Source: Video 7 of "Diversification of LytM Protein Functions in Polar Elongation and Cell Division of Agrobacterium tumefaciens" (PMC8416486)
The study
The authors delete, deplete or overexpress LytM-domain proteins and the cell wall amidase AmiC in A. tumefaciens, a rod-shaped plant pathogen that grows from its pole, and examine growth, shape, division and viability.

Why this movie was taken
It combines two perturbations. The cells lack the amiC gene, and their only copy of dipM (an NlpD ortholog, a LytM protein predicted to be catalytically inactive) is under an IPTG-inducible promoter. IPTG was removed and cells were pre-depleted in liquid for 6 h, to avoid overcrowding, before filming without IPTG on a 1.25% agarose pad of LB rich medium, at room temperature (about 23 °C). Single panel, DIC (greyscale relief, no fluorescent marker). One image every 10 min, 109 frames, 18 h in all; the printed clock runs from 00:00:00 to 00:18:00, so its middle field is hours. Time zero is the start of filming, not of depletion. Scale bar 2 µm (lower right).

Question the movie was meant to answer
How do cells lacking AmiC grow, divide and keep their shape as DipM is depleted, and does the absence of AmiC change the effects of DipM depletion?

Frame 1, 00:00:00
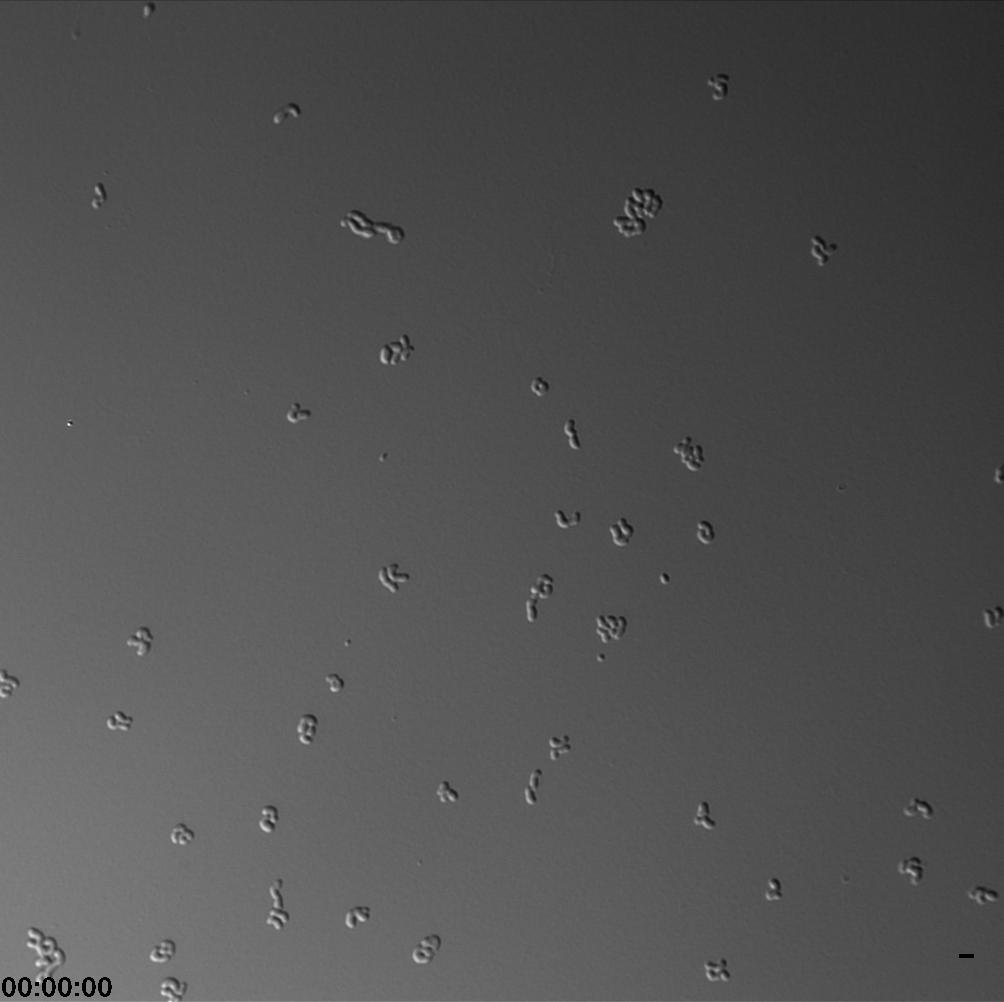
These are *Agrobacterium tumefaciens* cells, rods that insert new wall at one pole, then shift growth to midcell, where the FtsZ-based division machinery builds a septum. Separating the daughters requires cutting the peptidoglycan they share. AmiC is an amidase, which removes stem peptides from glycan strands, and in other bacteria NlpD-type LytM proteins that lack catalytic activity switch such amidases on. These cells have no AmiC, and with IPTG gone they make little new DipM, so existing protein is diluted by growth or degraded. If DipM acts only through AmiC, its loss should add little. New swelling, branching or lysis would point to other partners or roles.

The population is already abnormal after 6 h of depletion. Few cells are simple, isolated rods: most form compact groups a few micrometres across, made of rounded lobes, curved segments or Y-shaped junctions, with furrows between units. Larger groups hold many lobes, and one elongated group has a narrow bridge leading to a rounded end. This fits daughters that constrict but stay attached, plus misplaced growth poles, though DIC cannot show whether septa are complete or cells merely adhere. Nor can this frame divide the blame between missing AmiC and falling DipM. Most cells keep firm relief, so they are probably intact; growth remains to be seen.

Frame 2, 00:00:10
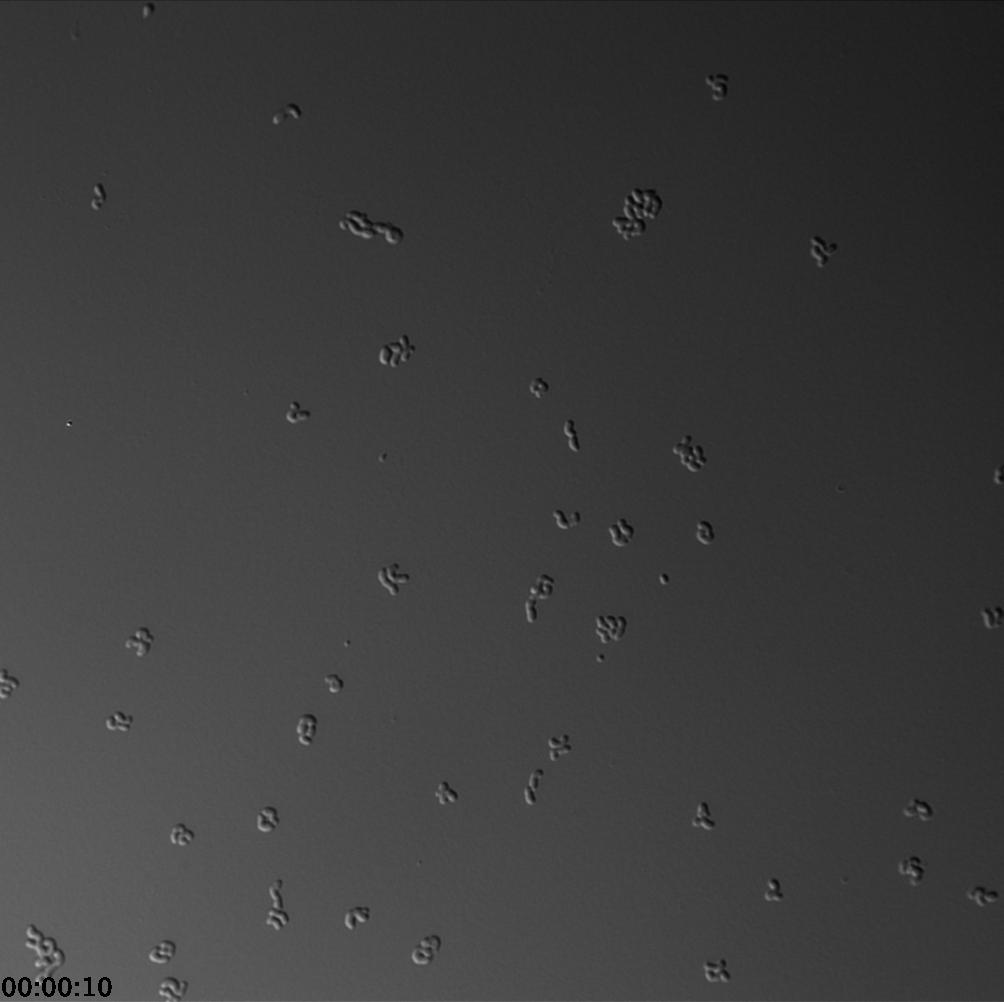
The cells show almost no measurable growth in these ten minutes, as expected: *A. tumefaciens* probably needs a few hours to double at this temperature, so ten minutes would add only a few percent to each unit. Nearly every group keeps its lobes, furrows and junctions, and no cell clearly lyses, swells or divides.

The exception is one small group that looked like two stacked lobes and is now a rounder cluster with crossing furrows. New septa are unlikely to make several units so quickly. More likely, cells already present pivoted or settled against one another on the pad, perhaps while still joined by uncut wall or held by surface adhesion. If so, at least some of these compact groups contain several hinged units rather than one branched cell, but DIC cannot show whether their cytoplasms are separate. The interval is too short to reveal any effect of falling DipM.

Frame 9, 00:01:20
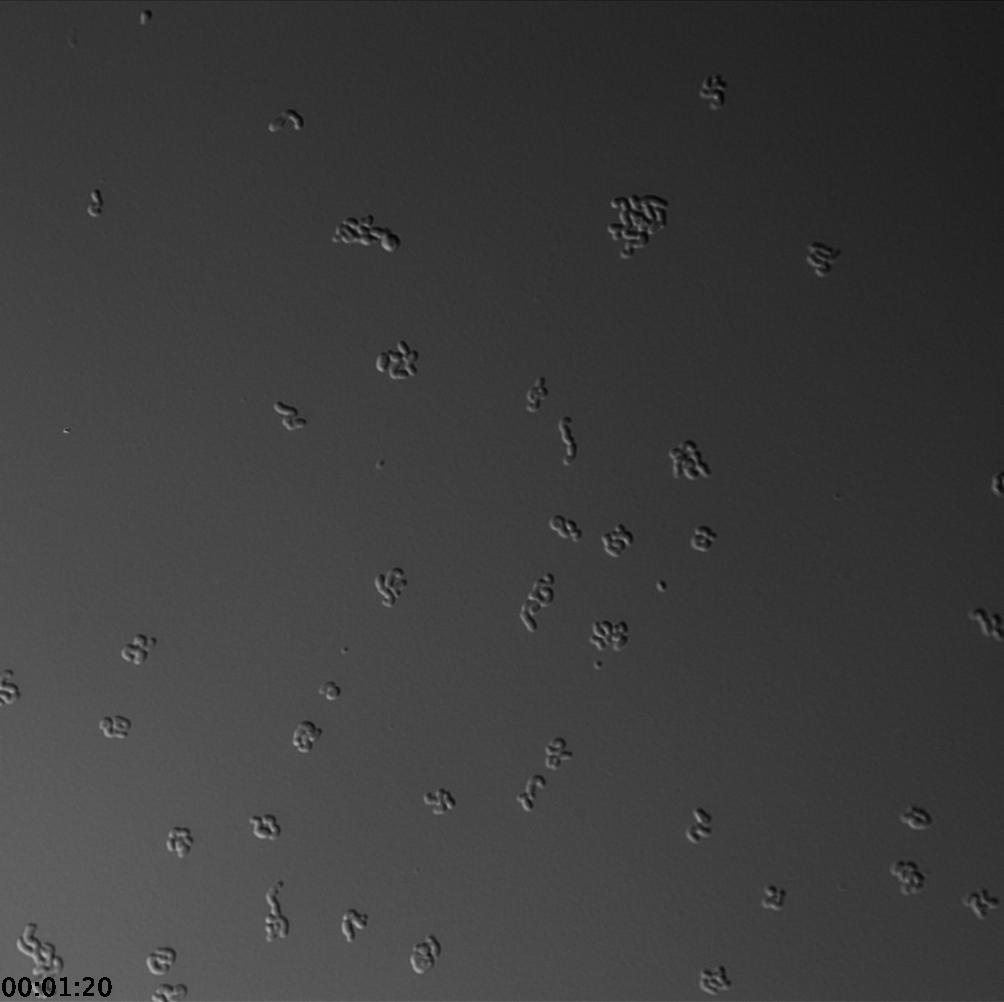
The cells are growing and still building wall, so 7 h of DipM depletion without AmiC has not stopped elongation. Their combined footprint rises by roughly a quarter in 80 min. One slender, constricted unit near the centre lengthens by roughly half in 70 min, and a small compact group beside it stretches into a short chain. Another group pushes out an arm, consistent with growth from a pole, although DIC cannot show where wall is inserted. Growth is uneven: one two-lobed unit at the edge of the population adds only about a tenth.

The added material stays within existing groups. More lobes and furrows appear, but no group clearly splits into freely separate cells. Failure to cut septal wall could cause this, but staying together is not proof of it: in the study's wild-type movie, sister cells that separate normally also stay packed side by side on agarose. The abnormal sign here is the shape, curved and lobed units instead of aligned straight rods.

The largest group opens between about 20 and 80 min from two compact masses into a looser array of curved rods. Its footprint grows by more than half, faster than the population's, so elongating cells probably also push a piled cluster flatter, which supports hinged units. No clear lysis or widespread swelling appears.

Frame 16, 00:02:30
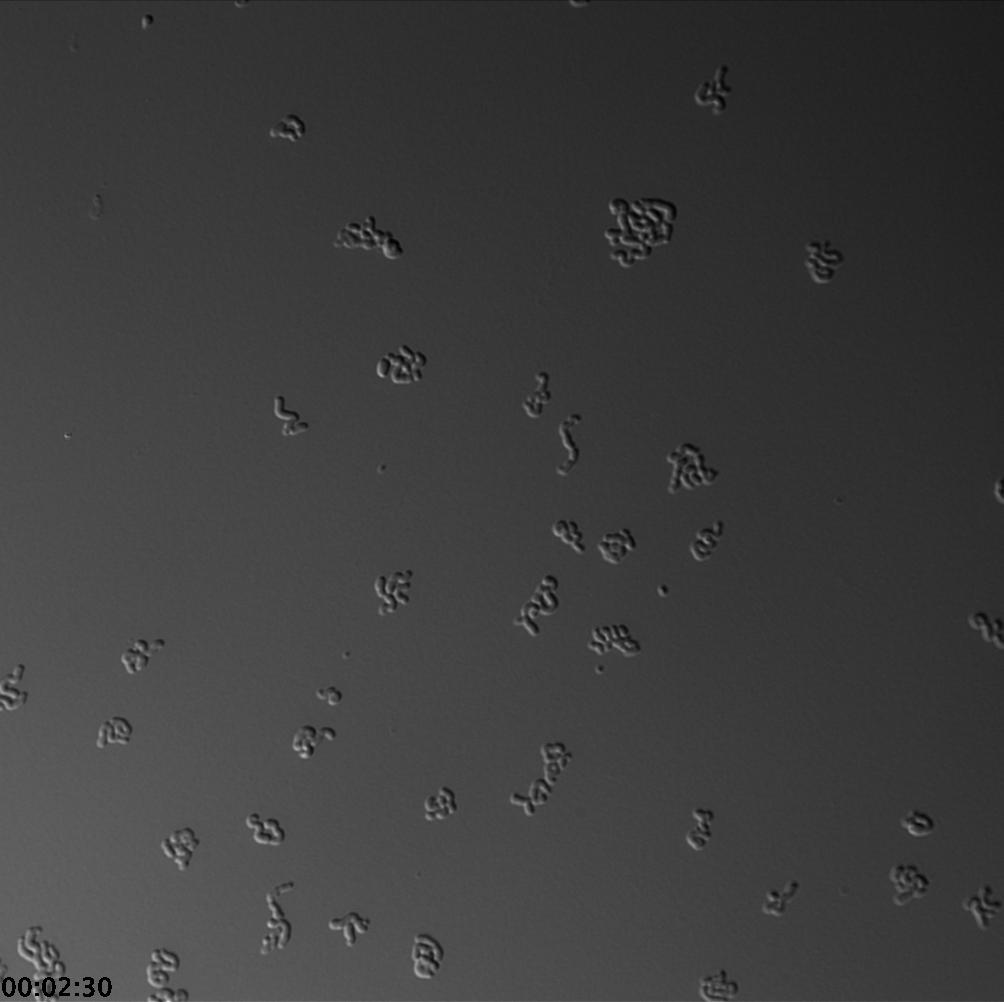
The first cell lysis appears: a small two-lobed unit at the edge of the population loses its relief between 00:01:20 and 00:01:30 and stays a faint ghost of similar outline. Loss of dense cytoplasm while the wall persists best explains this. A local wall breach under turgor is likely, with no obvious ballooning beforehand. Both lobes fade within one interval, suggesting a shared cytoplasm and an unfinished septum, though two near-simultaneous failures are possible. One death cannot be assigned to DipM loss.

Most other cells keep elongating. Several compact groups push out narrow arms, and the slender central unit lengthens by roughly a fifth to a quarter, still constricted and unseparated. Two neighbouring groups come to abut, and one exposed end becomes forked, consistent with a second growth pole or with attached daughters splaying apart. The elongated group with the rounded end barely grows, so activity remains uneven. Widespread swelling is still absent, leaving abnormal shape as the clearest defect so far; how much of the close packing reflects uncut wall is still open.

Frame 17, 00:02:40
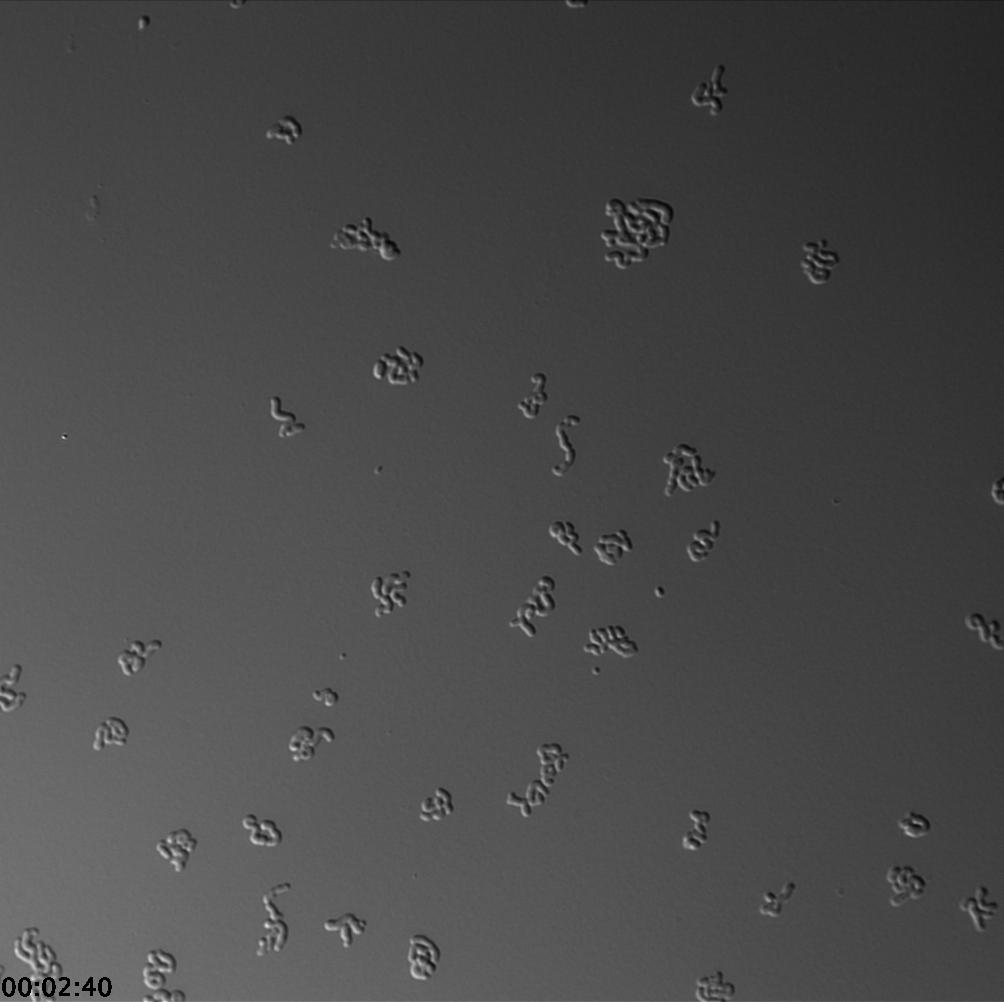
The cells make no new large-scale change in these ten minutes, as expected if each adds only a few percent of its length. The groups keep their arms, forks and furrows, none releases a separate daughter, and no further cell loses its relief. The earlier death therefore remains isolated, and its ghost stays faint without regaining contrast.

The clearest local difference is in one compact group with a hooked side unit. A single lower lobe now appears as several, so units there have probably pivoted or shifted slightly as they grow. The narrow link to the side unit is also easier to see, but the whole field is about a fifth brighter in this frame and every group shows more relief, so that gain says nothing about the link itself. The link could be an uncut septum or a thin stretch of cell body, and DIC cannot tell which. Neither reading shows a new effect of falling DipM.

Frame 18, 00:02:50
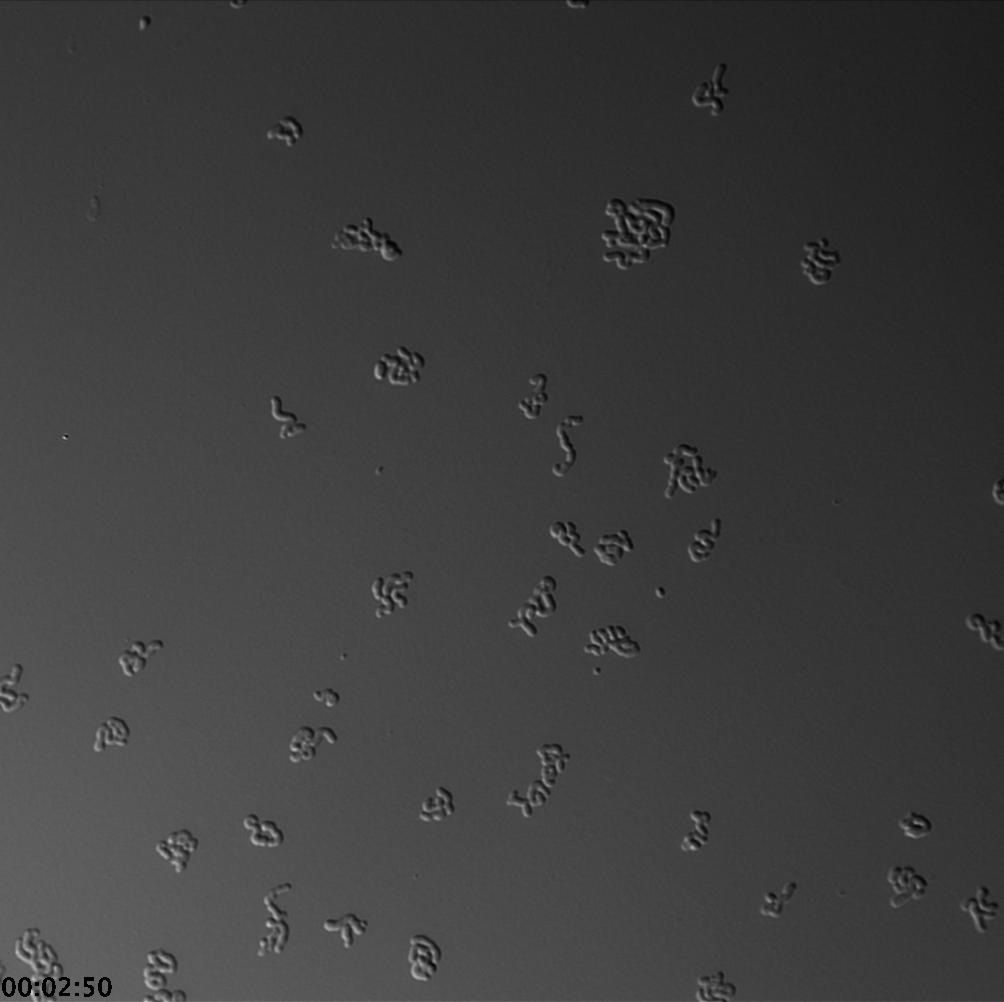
The cells continue without a clear new event. The groups keep their arms, forks and furrows, none sheds a daughter, and no further cell loses its relief. At almost 9 h since IPTG removal, the population is still mostly intact, so falling DipM without AmiC has not yet caused widespread lysis or swelling. This does not show that DipM is dispensable, because protein made earlier may persist and each cell has had little time to grow on the pad.

In the group with the hooked side unit, the lower lobes remain distinct now that the field is back to its usual brightness, and the hook still sits at the end of its thin link, perhaps very slightly farther out. The rearrangement of the lower lobes was therefore real, and fits slow growth of units that remain tethered. Whether uncut septal wall or a thin stretch of cell body forms that tether is still unresolved.

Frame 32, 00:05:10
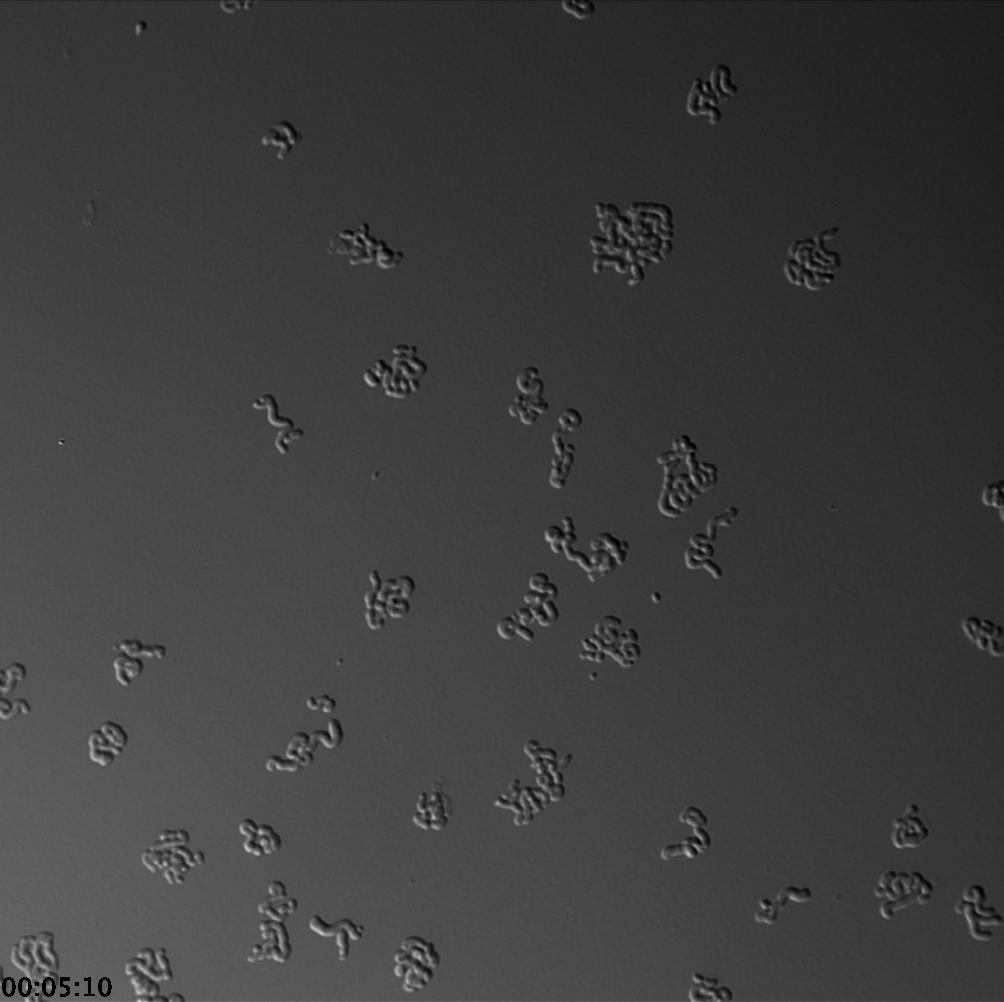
The cells keep growing within their groups, and their tips increasingly curl, so the main change is in curvature. Several groups extend arms. The hooked side unit lengthens and thickens while staying linked to its group, which sends out another arm on the opposite side. No group clearly releases a daughter, though growth on agarose alone can keep sisters together.

The central slender unit's upper tip bends between about 00:02:50 and 00:03:30 and closes by about 00:04:00 into a ring roughly twice a cell's width, with a central gap. The tip is therefore a tightly curled rod, not a ballooned pole. Curling needs more wall on one flank than on the other, so growth or cleavage is probably unequal around the cell. In the study's movie of *amiC* mutants that retain DipM, cells are also strongly curved, so missing AmiC may be enough to cause this and it cannot be credited to DipM loss.

Faint, granular material appears beside a compact group at about 00:04:00, probably from a second lysis. Neighbouring lobes keep firm relief, suggesting that at least some attached units have separate cytoplasms: membranes closed, with wall uncut or cells merely adhering. Death remains sporadic.

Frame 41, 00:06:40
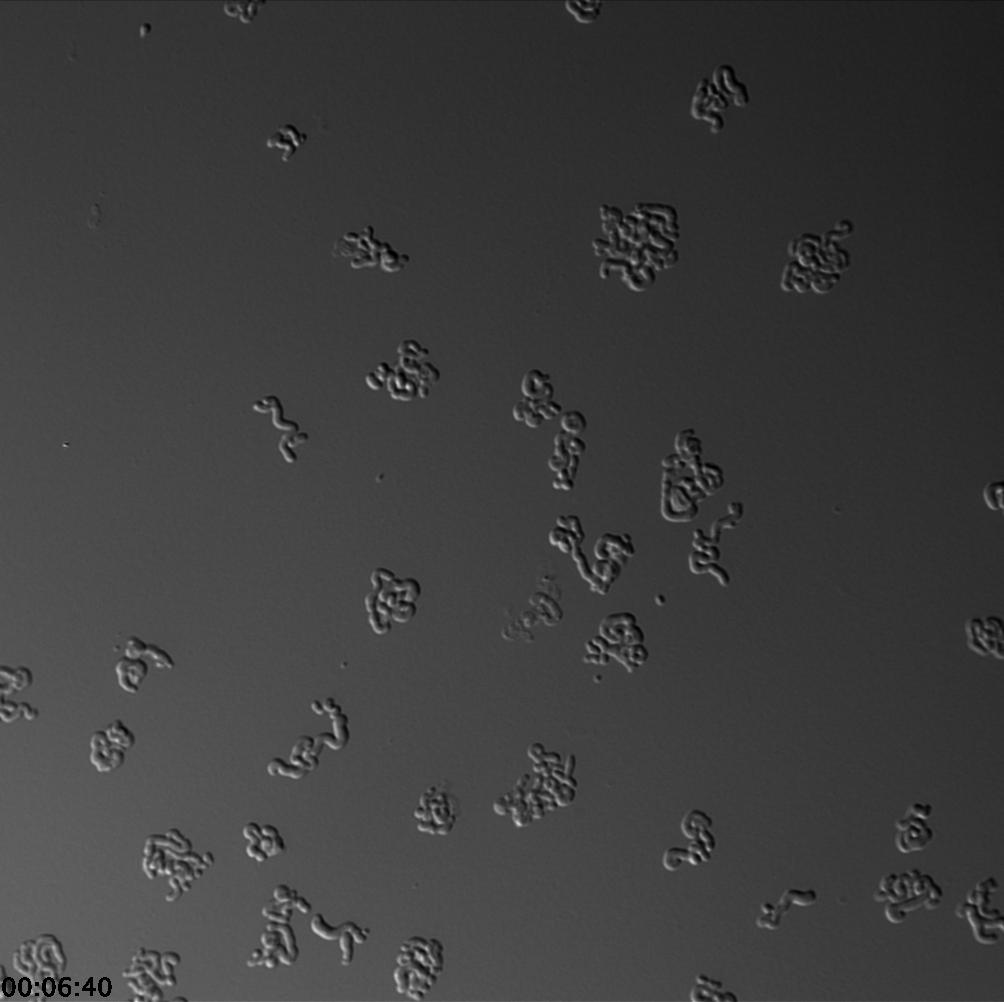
Lysis now destroys most of a connected group in two steps. Between 00:05:20 and 00:05:30 the upper lobes of the central group with rounded ends lose their relief and its curved middle part weakens. The lower lobes stay fully firm for that interval, then empty between 00:05:30 and 00:05:40, while the middle part keeps weak contrast. A single shared cytoplasm should have emptied together, so this group probably held at least two compartments, each spanning several lobes. Failure of the first may have stressed the wall of the second. Its lobes were already broad: at a given turgor, a wider cell carries more wall tension, which could make a breach likelier.

Surviving cells keep growing. The formerly slender unit keeps its curled tip intact while its lower part thickens into a lobed cluster, and rounded or curled lobes become more prominent in the neighbouring group and at the edge of the largest one. Growth brings some groups into closer contact, but none clearly sheds a daughter. Lysis is therefore increasing although AmiC is absent. *amiC* mutants that retain DipM lyse little in the study's companion movie, so the deaths fit a DipM role beyond activating AmiC.

